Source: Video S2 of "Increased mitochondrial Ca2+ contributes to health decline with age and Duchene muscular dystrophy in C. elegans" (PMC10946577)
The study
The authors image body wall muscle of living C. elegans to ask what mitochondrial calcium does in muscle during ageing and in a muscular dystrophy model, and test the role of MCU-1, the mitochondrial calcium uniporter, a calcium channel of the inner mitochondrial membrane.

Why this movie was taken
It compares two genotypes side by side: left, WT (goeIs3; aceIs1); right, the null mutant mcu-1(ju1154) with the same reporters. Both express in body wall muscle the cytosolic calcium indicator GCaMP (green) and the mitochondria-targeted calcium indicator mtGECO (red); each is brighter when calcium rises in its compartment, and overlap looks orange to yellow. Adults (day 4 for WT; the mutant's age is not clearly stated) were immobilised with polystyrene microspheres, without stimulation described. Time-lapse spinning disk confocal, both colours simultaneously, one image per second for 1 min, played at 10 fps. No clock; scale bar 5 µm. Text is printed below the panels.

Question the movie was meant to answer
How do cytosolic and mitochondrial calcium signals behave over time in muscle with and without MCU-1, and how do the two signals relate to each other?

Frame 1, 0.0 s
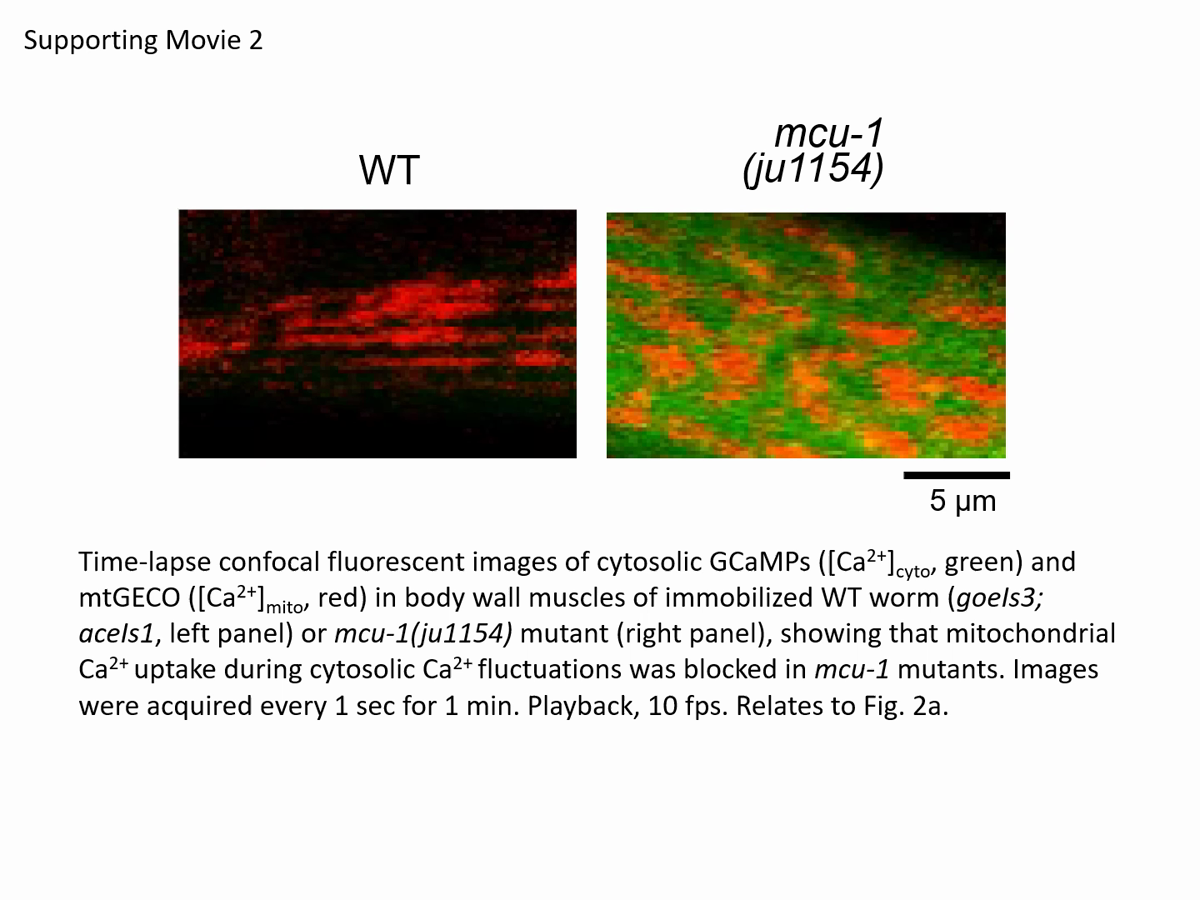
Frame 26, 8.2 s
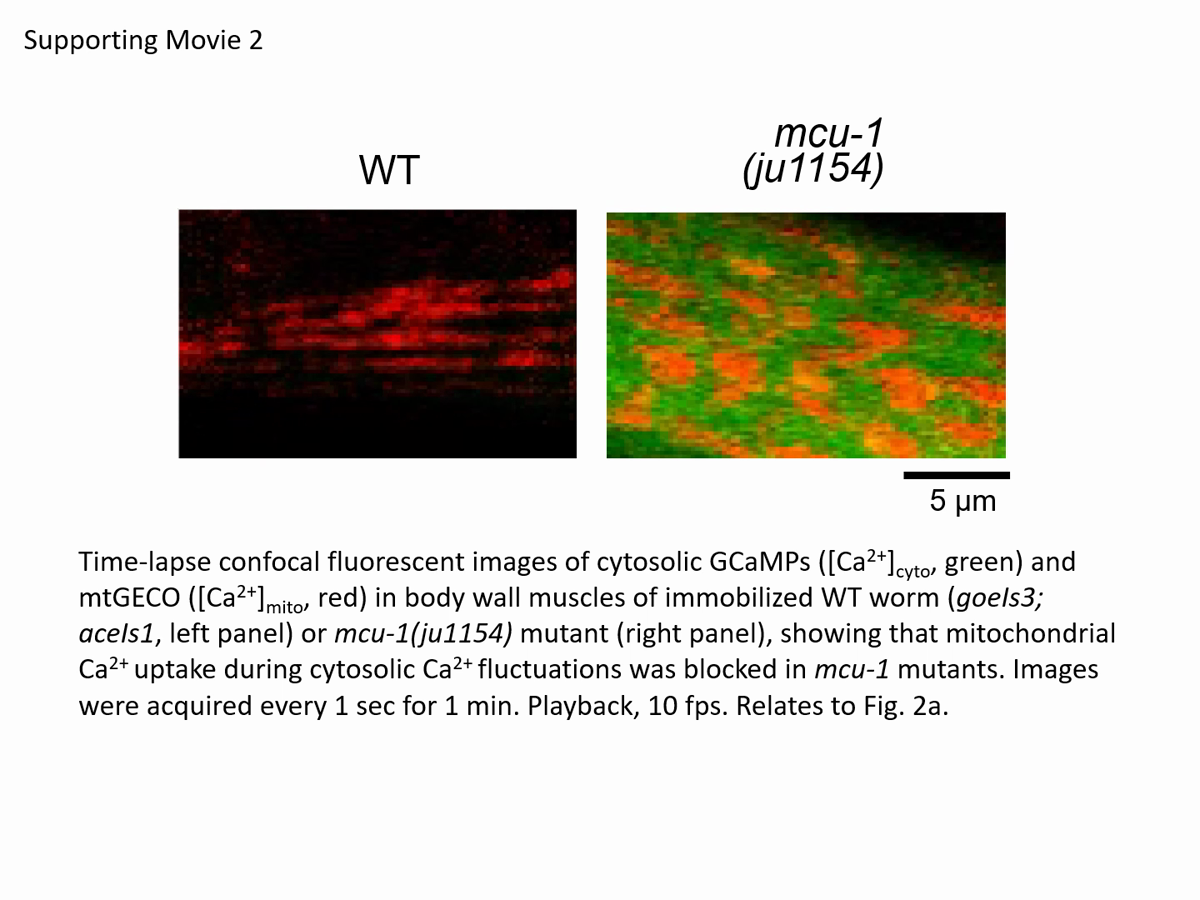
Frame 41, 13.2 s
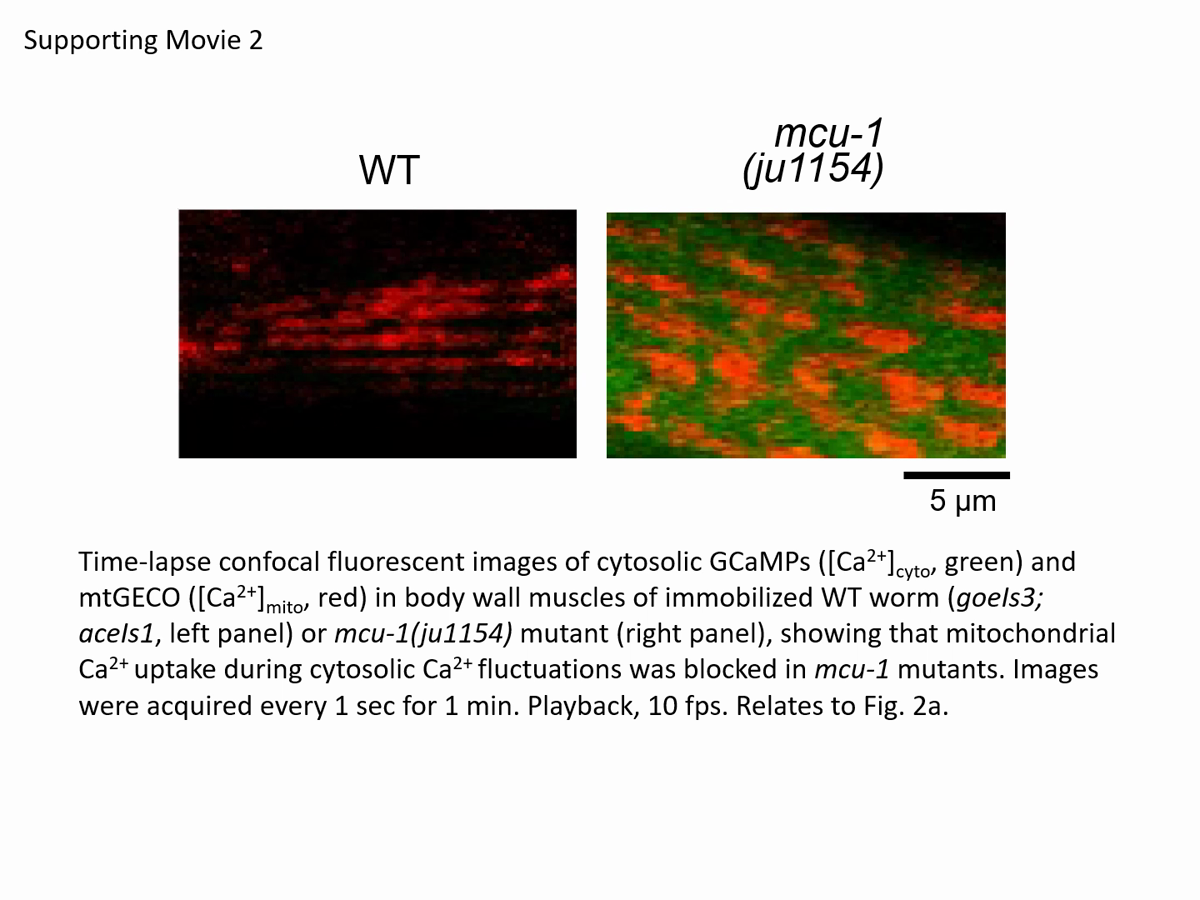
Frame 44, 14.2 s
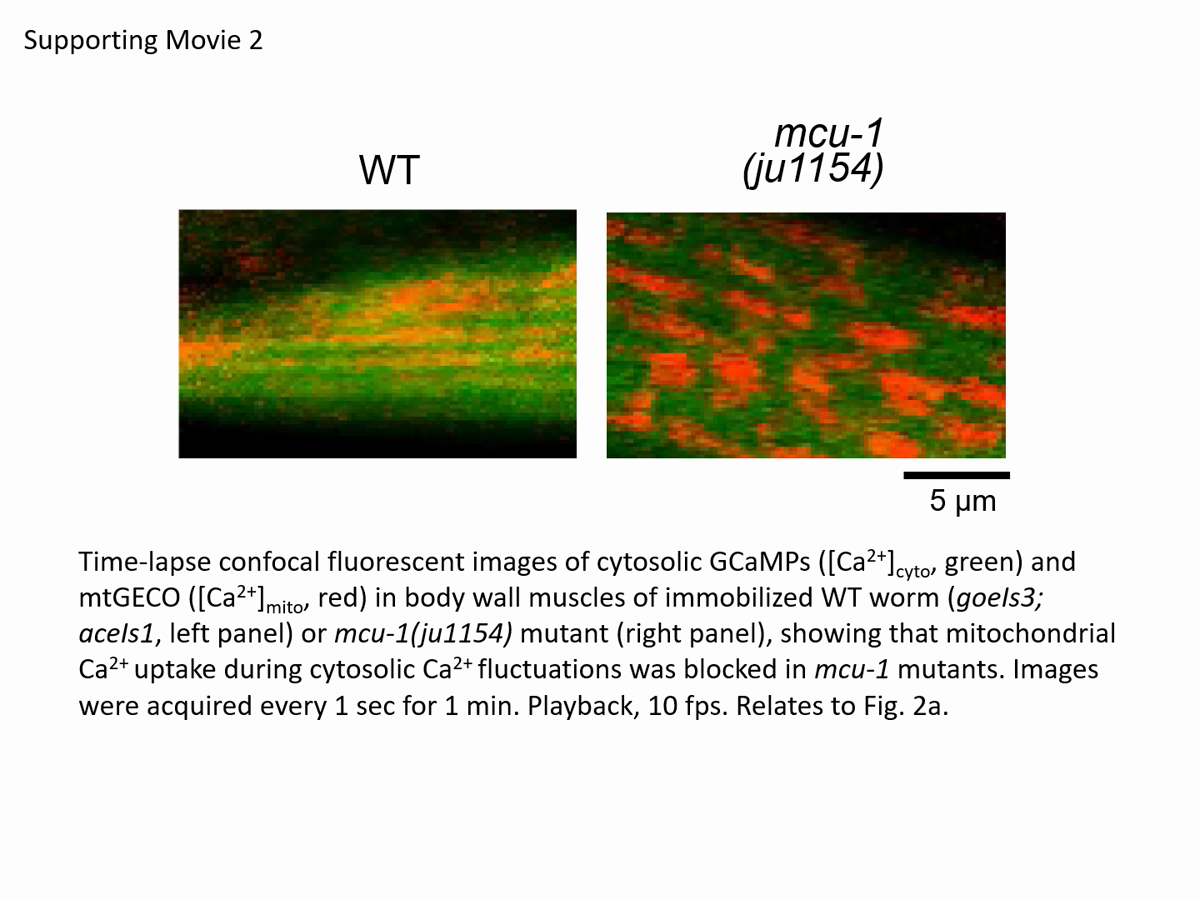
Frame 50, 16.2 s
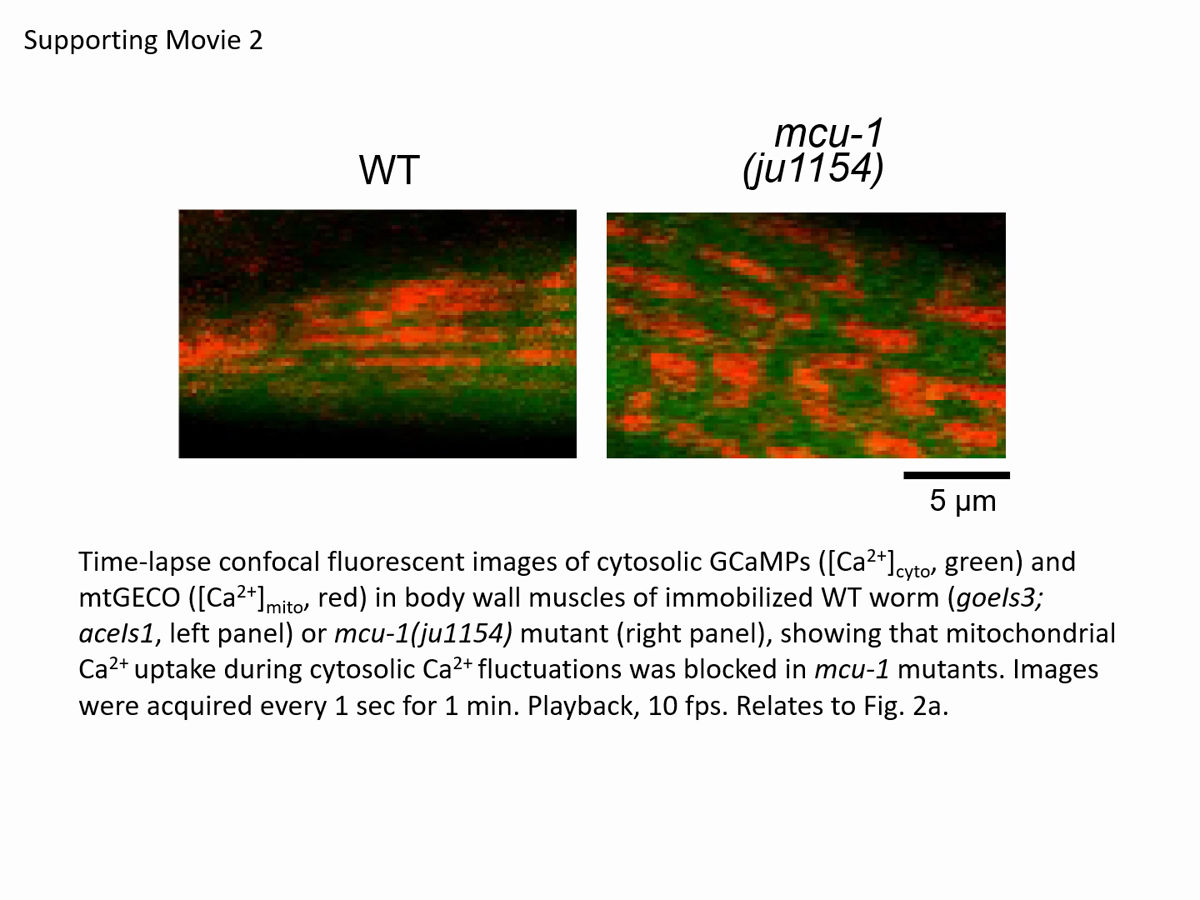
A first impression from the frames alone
Cytosolic calcium clears several times more slowly in the mcu-1 muscle. WT GCaMP falls to nearly dark within about four seconds after each of three transients. The mutant takes five to ten seconds to lose each rise and starts the next from a visible level. The difference repeats in every event. Loss of a mitochondrial sink is one explanation. Prolonged or weaker excitation, impaired SERCA fuelling, age, muscle region or GCaMP expression are others. The mutant also rises more slowly, which fits drawn-out excitation as well as a lost buffer. In mouse muscle, MCU loss had little effect on cytosolic signals, so a clearance role would be notable.

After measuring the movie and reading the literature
Slow calcium decay in mutant, but normal muscle too
In the one mutant field shown, calcium fades about two to four times more slowly than in the one normal field beside it, but the paper's supplement plots a normal muscle with similarly slow sawtooth signals, so the difference cannot yet be credited to the missing mitochondrial channel.

No test of cause could be run: there is no matched stimulus, voltage record, rescue or set of age-matched cells. What can be checked is whether the mutant field clears more slowly, and whether normal muscle ever does the same.

Worm body wall muscle fires spontaneous calcium transients. Here one wild-type field sits beside one lacking the mitochondrial uniporter MCU-1. In 3 of 3 complete wild-type transients GCaMP loses half its rise in 1.0-1.7 s and falls to near black. In 4 of 4 mutant transients it takes 3.0-4.2 s to lose half of a rise measured down to the next trough, and never gets dark. Images are evenly spaced and unsaturated, and Fig 2A plots the same shapes. The observation is real for these two fields.

Other movies favour a link with MCU block: wild type with the blocker Ru360 has half-decays of 2.5-4.1 s (5 of 5) and dys-1 with Ru360 3.2-8.2 s (3 of 3), while a second wild-type panel is fast. That panel, however, follows the first with r=0.994 and no lag. The fields look different, so I infer two regions of one recording, leaving one independent wild-type recording.

The supplement weakens the genotype reading. Fig S3A reports two typical patterns in wild type at each age. Of two day-4 traces, the 'single' one decays in about 2 s by eye; the 'continuous' one is a sawtooth decaying in about 4-7 s without reaching base. The mutant field resembles the second. Thus slow clearance does not require MCU loss, which is the reader's own refuting condition. This rests on one plotted slow trace; pattern frequency per genotype is not given. Reported widths help little: wild-type day 4 is given as both 5.8 and 8.0 s, while I measure 2.3-2.8 s in the movies.

A lost sink remains possible: 3 of 3 blocked panels are slow, and the wild-type field clears fully despite firing at a similar interval. Against it, Ru360 narrowed dys-1 transients to the wild-type group, mcu-1 RNAi left wild-type whole-body GCaMP unchanged, and decay shapes differ between blocked panels. I put pattern or firing state at 50%, sink loss near 30%, reporter, age and region at the rest.

The paper plots this difference but does not state or quantify it. Slower clearance after MCU loss is known in RBL cells, and ruthenium red slowed relaxation in slow vertebrate muscle. The useful next step is to score single and continuous cells separately in both genotypes, then apply matched optogenetic stimuli.

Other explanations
1. Losing MCU-1 removes a cytosolic sink and slows clearance, about 30%. For: 3 of 3 MCU-blocked panels slow; mitochondrial steps large in WT and nearly flat in mcu-1. Against: the slow WT day-4 trace; Ru360 shortened dys-1 width from 23.0 to 11.6 s, the same statistical group as WT at 8.0 s; mcu-1 RNAi left WT whole-body GCaMP unchanged (Fig 6F), though that static measure would not resolve decay; the Ru360 panels are often near-linear or shouldered while mcu-1 is convex.
2. GCaMP buffering, saturation or higher resting signal, about 10%. For: bright mutant baseline. Against: same transgenes by name, no display saturation. Expression untested.
3. Age, temperature, muscle region, depth or worm health, about 8%. For: width grows with age in WT; mutant age not clearly stated. Untested.
4. Splice, timing or display artefact, about 2%. Against: even 1 s steps, Fig 2A plot.

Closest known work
Nearest: PMC10946577 (source, opened) plots the difference without stating or quantifying it, and also plots a slow WT trace. Left as new: only the measured decay times and the apparent shared WT recording.
PMC7696937 (opened passages): mcu-1 worms, pharynx; mitochondrial oscillations slightly wider and higher, pumping slower, attributed to changed neuronal stimulation. Same gene and animal; different tissue, mitochondrial rather than cytosolic signal.
PMC9297197 (review, opened passages): ruthenium red slowed relaxation in mitochondria-rich slow muscle (Gillis 1997, cited there); MCU silencing or knockout in mouse FDB gave no change or -10% amplitude, duration not determined.
PMC13197774 (opened passages): Mcu knockout RBL cells clear cytosolic calcium more slowly; WT MCU but not pore-dead MCU restored the dynamics. Non-excitable mammalian cells.
PMC10363449 (opened passages): MCU, redox and mobility; no decay data in the passages found.
PMC12608091, PMC13510160: search abstracts only, not opened.

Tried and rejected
Counting the Movie S4 WT panel as an independent repeat: rejected, r=0.994 at zero lag, 0.6-0.7 at +/-1 s. Saturation, repeated or spliced frames: rejected. The last Movie S4 frames jump back to the starting image, so its final event was not used. Exponential fits to the Ru360 panels are unreliable (negative offsets, some at the bound); half-times used. Fig S3 traces could not be digitised by script (figures not on disk) and were read by eye. Two further searches gave nothing closer. No calls remain.

